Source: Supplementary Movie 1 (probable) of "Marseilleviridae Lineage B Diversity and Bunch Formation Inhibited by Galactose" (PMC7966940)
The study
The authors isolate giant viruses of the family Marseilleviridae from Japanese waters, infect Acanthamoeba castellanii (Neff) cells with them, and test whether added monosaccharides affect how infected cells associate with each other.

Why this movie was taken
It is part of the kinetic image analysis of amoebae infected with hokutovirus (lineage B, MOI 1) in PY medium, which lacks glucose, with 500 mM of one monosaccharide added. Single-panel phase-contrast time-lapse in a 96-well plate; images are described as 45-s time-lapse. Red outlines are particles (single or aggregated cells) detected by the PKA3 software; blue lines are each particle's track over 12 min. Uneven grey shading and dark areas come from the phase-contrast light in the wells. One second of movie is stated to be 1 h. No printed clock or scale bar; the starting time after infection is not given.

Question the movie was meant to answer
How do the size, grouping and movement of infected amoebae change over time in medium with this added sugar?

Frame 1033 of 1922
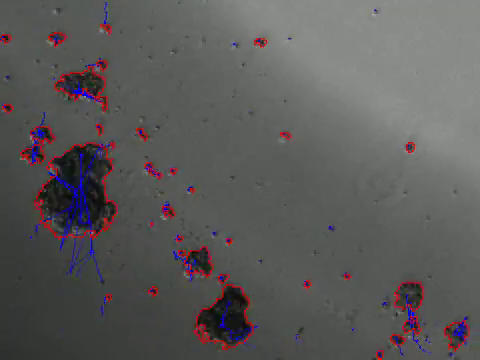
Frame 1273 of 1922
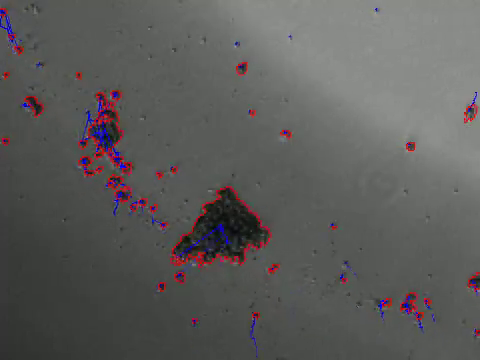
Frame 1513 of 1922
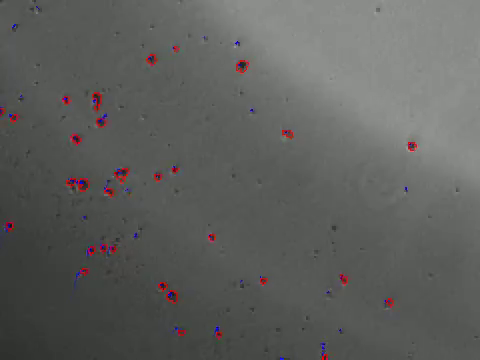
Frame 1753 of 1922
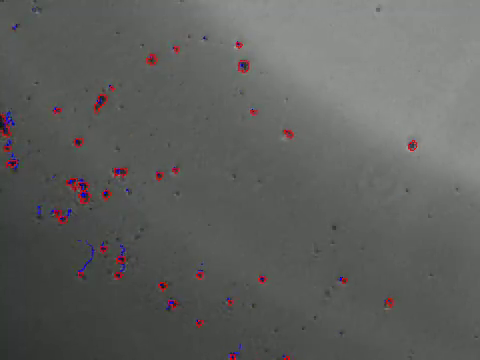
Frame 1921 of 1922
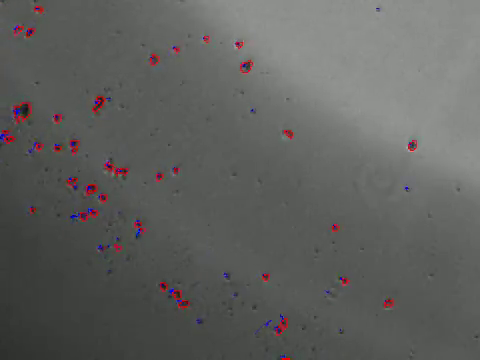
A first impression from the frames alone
Some amoebae drift and then become anchored late in infection. Frames: one particle shifts slowly down-left between 988 and 1207, then stays virtually fixed to 1921. A second appears to drift leftward around 1372-1427 and then holds its place from 1482 to the end. The notes mostly treat stationary cells as having kept their grip. Inference: attachment to the floor may be regained or newly formed after rounding, through encystment, sticky virus-altered surfaces or lysis residue on the floor. The identity of the second particle before 1427 is uncertain.

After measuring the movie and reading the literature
Two drifting infected amoebae stop at floor specks
Late in the movie, two loose amoebae (or small particles outlined as such) that had been drifting across the well came to rest beside tiny specks already fixed to the floor and stayed there to the end, six to eight hours later, but most other stops that we found had no visible speck.

What was not tested comes first: there is no stain, applied flow or uninfected control, and I could not count drifters that passed a speck without stopping, because the detector failed on a visible case. The cause of the hold is therefore open.

The observation is right. Both named particles (2 of 2) drift and then hold to the end. P1 enters near frame 909, pauses for about 1.7 h, runs again and settles by about 1260. P2, whose earlier identity was doubted, is one track from 1325; it moves 62 pixels in an hour and settles by about 1433. Neighbouring specks do not travel with them, so this is not stage movement.

Images from before arrival show a small dark speck at both final sites; only about 3% of nearby positions are as close to something that dark. P1 touches its speck near 1113 and turns around it from upstream to downstream, at about 6 pixels and then closer. P2 turns less. I think contact with the speck held these two, at about 0.6.

Several measurements go against a wider claim. Of 21 distinct automatic stops in two movies, 16 have no visible speck, and of the five that do, one is an identity swap and two lie in crowds. P1's first pause has no speck, and P2 slowed before reaching its own. A third cell stopped at a speck for about six minutes and left. In the other movie one cell stayed at a speck for about four hours, without a swing like P1's, then slipped; another long hold there is one part of a particle that split. Stopping repeats in 1 of 1 other movie, but stopping at specks is not a rule.

Flow had not ended when P1 was first held, because neighbours still moved; for P2 after 1437 this is unproven. Encystment has no support, since outlined area does not shrink, but a wall could not be resolved. Whether the hold is glue or a bump, and what the specks are, is inference.

The paper measures bunch size and its inhibition by galactose and does not discuss single cells stopping. Size timing makes glucose probable for this movie. The nearest opened paper, PMC6336878, describes rounding, lost adherence and bunching. What remains as new is two traced cases. Weakly attached cells catching on surface debris is an ordinary kind of event, so interest is low to moderate. Gentle flow over infected and uninfected rounded cells, on clean and residue-bearing floors, would decide it.

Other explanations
These are not mutually exclusive.

1. Cells adhere to the floor itself, with no need of a speck (renewed or remaining adhesion): about 0.3 for P1 and P2. For: 16 of 21 automatic stops, P1's first pause and P2's earlier slowing have no speck. Against: both final sites do.

2. Drift ceased locally: about 0.1 as sole cause. Against, for P1: a neighbour about 40-90 px away kept drifting at 1125-1169 while P1 was held, and P2 drifted about 70-80 px away while P1 was nearly still. Open: for P2 after 1437, and P1 after P2 stopped, no local drifter was recorded. A check found slower drifters (median about 42 px/h) elsewhere to the end, but it misses fast ones.

3. Encystment: about 0.05 and not tested. Outlined area does not shrink; a wall cannot be resolved.

4. Mechanical snag on a bump or scratch rather than adhesion: cannot be separated from the leading account.

5. Identity swap: about 0.02 for P1 and P2, but real for track 4362.

6. Chance overlap of stop and speck: about 0.001 for both if independent and chosen in advance, but the specks were looked for after the stops were known, so the true chance is larger.

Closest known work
Nearest opened: PMC6336878 (tupanvirus, passages). Same: infected amoebae round, lose adherence and bunch; lysed cells can remain adhered. Different: no drifting cell stopping in the passages read.

PMC7966940 (source, opened): same movies, no single-cell stopping.
PMC6988830 (PKA3 method with hokutovirus, passages opened): aggregation and tracks, no stopping described there.
PMC8552732 (PKA3 on other giant viruses, passages opened): rounding, rotation, particles adhering to amoebae; hokutovirus not analysed.
PMC11285858 (mimivirus cytopathic kinetics, passages opened): crawling declines to a halt, which differs from passive drift then a stop.
PMC6543897 (bunch discovery, passages opened): no floor re-attachment in the passages read.
PMC5417443 and PMC11592243: search abstracts only, not opened; amoeba adhesion and detachment forces without infection.

Left as new: two traced cases of a drifting particle stopping at a floor speck in a hokutovirus-infected culture.

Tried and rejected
General rule 'drifters stop at specks': not supported. Raw list entries were 3 of 16 (glucose) and 4 of 15 (galactose) against 5.8% and 4.5% of nearby positions; the median rank of darkness in glucose was 0.56, no better than chance. Entries include duplicates, crowds and a swap, and P1's final stop was not found automatically but added by hand. The binomial values in a check are therefore not used.

Drifter detector near P1 and P2: zero everywhere, even where a drifter is visible, so discarded. The 'no drifters within 60 px' of a check is discarded for its 9 px linking limit.

Stage movement: floor pattern shifts by about 2 px on each axis between 801 and 1921, far less than the 62 and 77 px net travel.

My earlier statement that stopping is abrupt on contact is withdrawn: P1's creep lasted nearly 2 h and P2 slowed beforehand.

